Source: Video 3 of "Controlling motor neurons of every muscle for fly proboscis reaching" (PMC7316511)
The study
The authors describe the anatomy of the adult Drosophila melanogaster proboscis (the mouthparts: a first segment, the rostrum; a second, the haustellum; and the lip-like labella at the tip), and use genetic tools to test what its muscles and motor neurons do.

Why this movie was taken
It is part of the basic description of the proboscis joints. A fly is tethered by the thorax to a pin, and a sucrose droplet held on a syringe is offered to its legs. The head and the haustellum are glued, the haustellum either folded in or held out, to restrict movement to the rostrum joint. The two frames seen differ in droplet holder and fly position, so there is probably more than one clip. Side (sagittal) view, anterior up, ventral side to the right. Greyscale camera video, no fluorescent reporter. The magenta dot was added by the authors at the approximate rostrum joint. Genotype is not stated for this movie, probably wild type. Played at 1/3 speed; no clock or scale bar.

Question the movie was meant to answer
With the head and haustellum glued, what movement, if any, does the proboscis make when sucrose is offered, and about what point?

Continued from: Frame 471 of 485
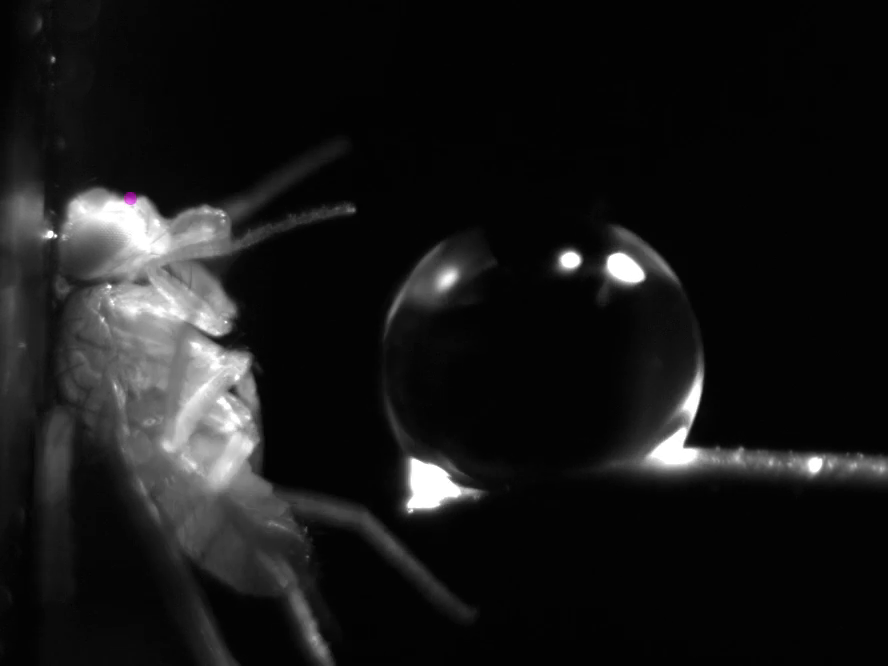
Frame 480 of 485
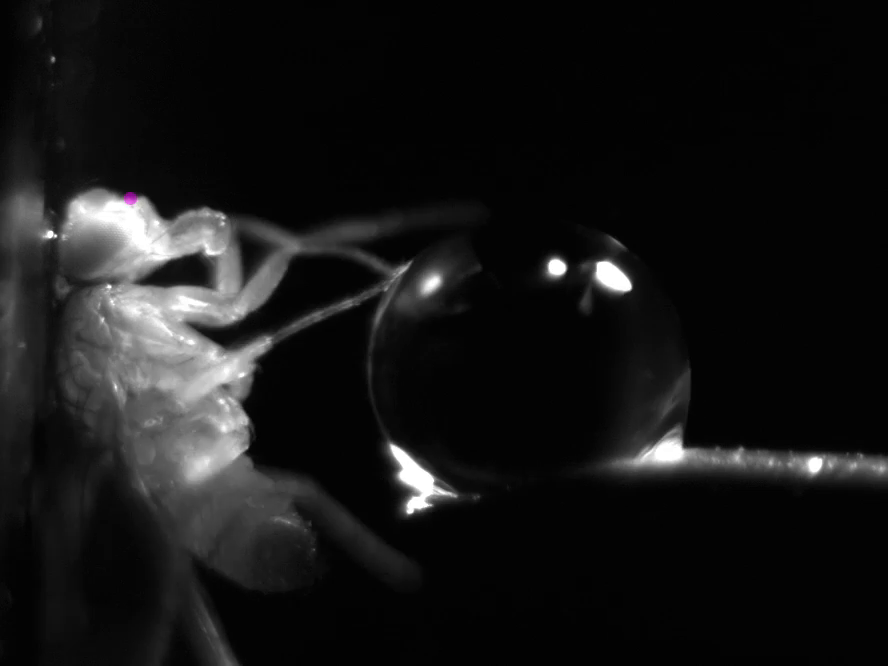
The fly keeps its rostrum in the same partly lowered posture while its legs return to the sugar. The forelegs swing away from the droplet and then reach out over it. A midleg also extends, and by the end its tarsus meets the nearer foreleg's at the droplet's edge, and the liquid again shifts toward the fly while the holder stays put. Taste bristles on both legs are probably being stimulated, yet the tip neither climbs nor drops by more than a slight amount. Leg sugar now seems too weak to trigger a new stroke, perhaps through sensory adaptation or waning central drive, though a lag in the response can't be excluded.

Midway, the forelegs clear the mouthparts and expose a stalk ending in a rounded, downturned tip, probably the labella. The proboscis does not sag then, so no leg is propping it up; low muscle tone or joint elasticity must hold it. The pivot gets no new test.

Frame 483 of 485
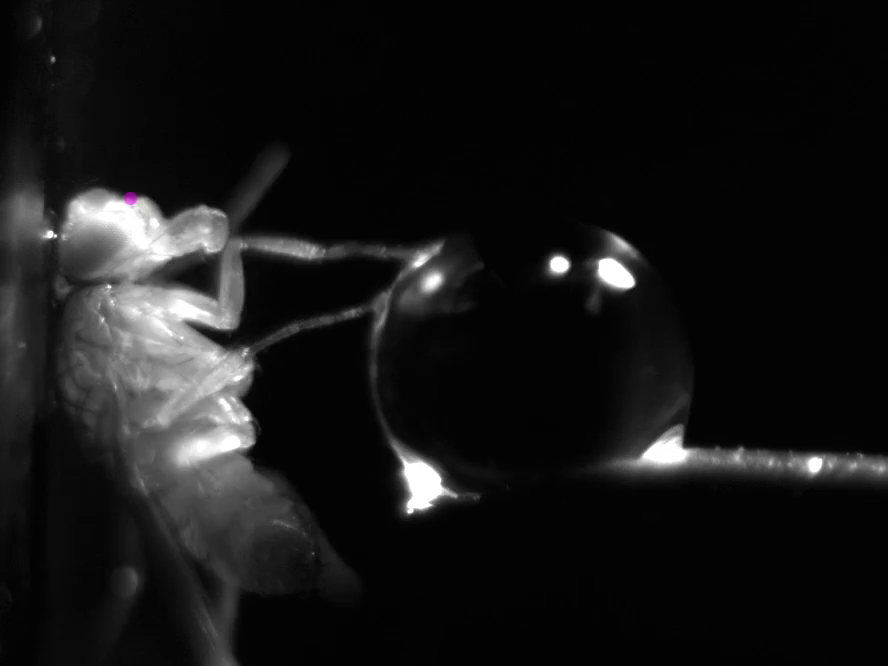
The fly keeps its rostrum partly lowered even though two legs are now on the sugar. The stalk and its rounded, downturned tip hold the same angle to the marked joint, and the head is still. One foreleg straightens onto the droplet while the other swings up and away. The midleg tarsus ends at a separate point lower on the edge, and the liquid rises into a small peak at each contact, so both tarsi are wetted.

Taste bristles on both legs can probably signal sugar, yet no stroke follows. A simple lag now looks less likely, though the interval is too brief to exclude it; adaptation or waning central drive remain plausible. The legs move independently of the rostrum, as expected if separate motor circuits drive them.

With the movie nearly over, the evidence rests on the earlier swings: with the haustellum glued in or out, the rostrum rotated about a hinge near the mark, without needing haustellum unfolding.

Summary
The fly reaches for food with a jointed proboscis. From other work, leg taste neurons excite brain feeding circuits, which drive separate motor neurons and muscles at each joint (PMC5315463). Gluing the head and haustellum isolates the rostrum. Each camera picture is shown for three frames.

In the first clip, titled haustellum glued in, the rostrum stays retracted until it swings outward from about frame 153. It peaks near frame 171, about 35° from rest, and its front edge is back at the resting slope by about frame 207, where it stays, within a few degrees, to the end of the clip. A title card at frame 243 introduces the glued-out condition. That fly samples sugar with its legs while its proboscis stays lowered, then swings it up by about 40° between frames 342 and 351. The rostrum then bobs, with high points near 372, 393-396, 405 and 432, and sags between them. By about frame 441 it is within about 10° of its starting posture, and it stays there to the end despite renewed leg contact with sugar. Muscle 9 probably drives extension, opposed by retractors or joint elasticity; muscle activity is not visible.

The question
Yes: the rostrum rotates outward and back, roughly about the marked point at the front of the face. With the haustellum glued in, frames 153-207 show the outer rostrum sweeping out and back while tissue near the mark shifts least, and the motion fits rotation about a point close to the mark. With the haustellum glued out, frames 342-441 show repeated arcs. The head stays still, so rotation needs neither head lifting nor haustellum unfolding.

Where the pivot lies is answered only approximately. In the glued-out fly, the large swings are best matched by rotation about a point slightly deeper in the face than the mark, off it by roughly a fifth of the mark-to-tip distance, and the tip comes about a tenth closer to the mark when raised. The mark is the authors' approximation, so this may be its placement error, slight give at the glued haustellum, soft-tissue bending, or a small sliding component.

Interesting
1. Leg sugar contact and rostrum strokes are only loosely coupled. Some rises come with, or one picture after, tarsi taking hold of the droplet (frames 342-345, 390-393, 402-405). Yet midleg contact around frames 306-321 and 444-468, and foreleg with midleg contact at 480-483, evoke none, and the rise at 426-429 has no new contact. This could mean that which legs taste matters, or that central drive adapts or wanes. The mismatch is fairly certain, its cause is not. Timed sugar pulses to single legs with motor-neuron calcium imaging, in hungry and fed flies, would test it.

2. Both flies bring the rostrum back to, or close to, its starting posture while legs are still on or near the droplet (frames 207-242 and 441-483). This could be active retraction, which other work attributes to motor neuron 1 (PMC5315463), or elastic recoil as muscle 9 relaxes. The return is clear, the mechanism a guess. Silencing retractor motor neurons in glued flies would separate these.

3. The glued-out rostrum makes repeated strokes (frames 351-441) during and between contacts. Steady activation of sweet taste neurons also gives repeated extensions (PMC5315463), so this may be a central rhythm, or repeated attempts because the labella never reach food. Confidence that the strokes occur is high; forelegs lying against the tip could contribute to some. Removing the forelegs while a midleg is offered sugar, touching sugar to the labella and silencing proprioceptors would help.

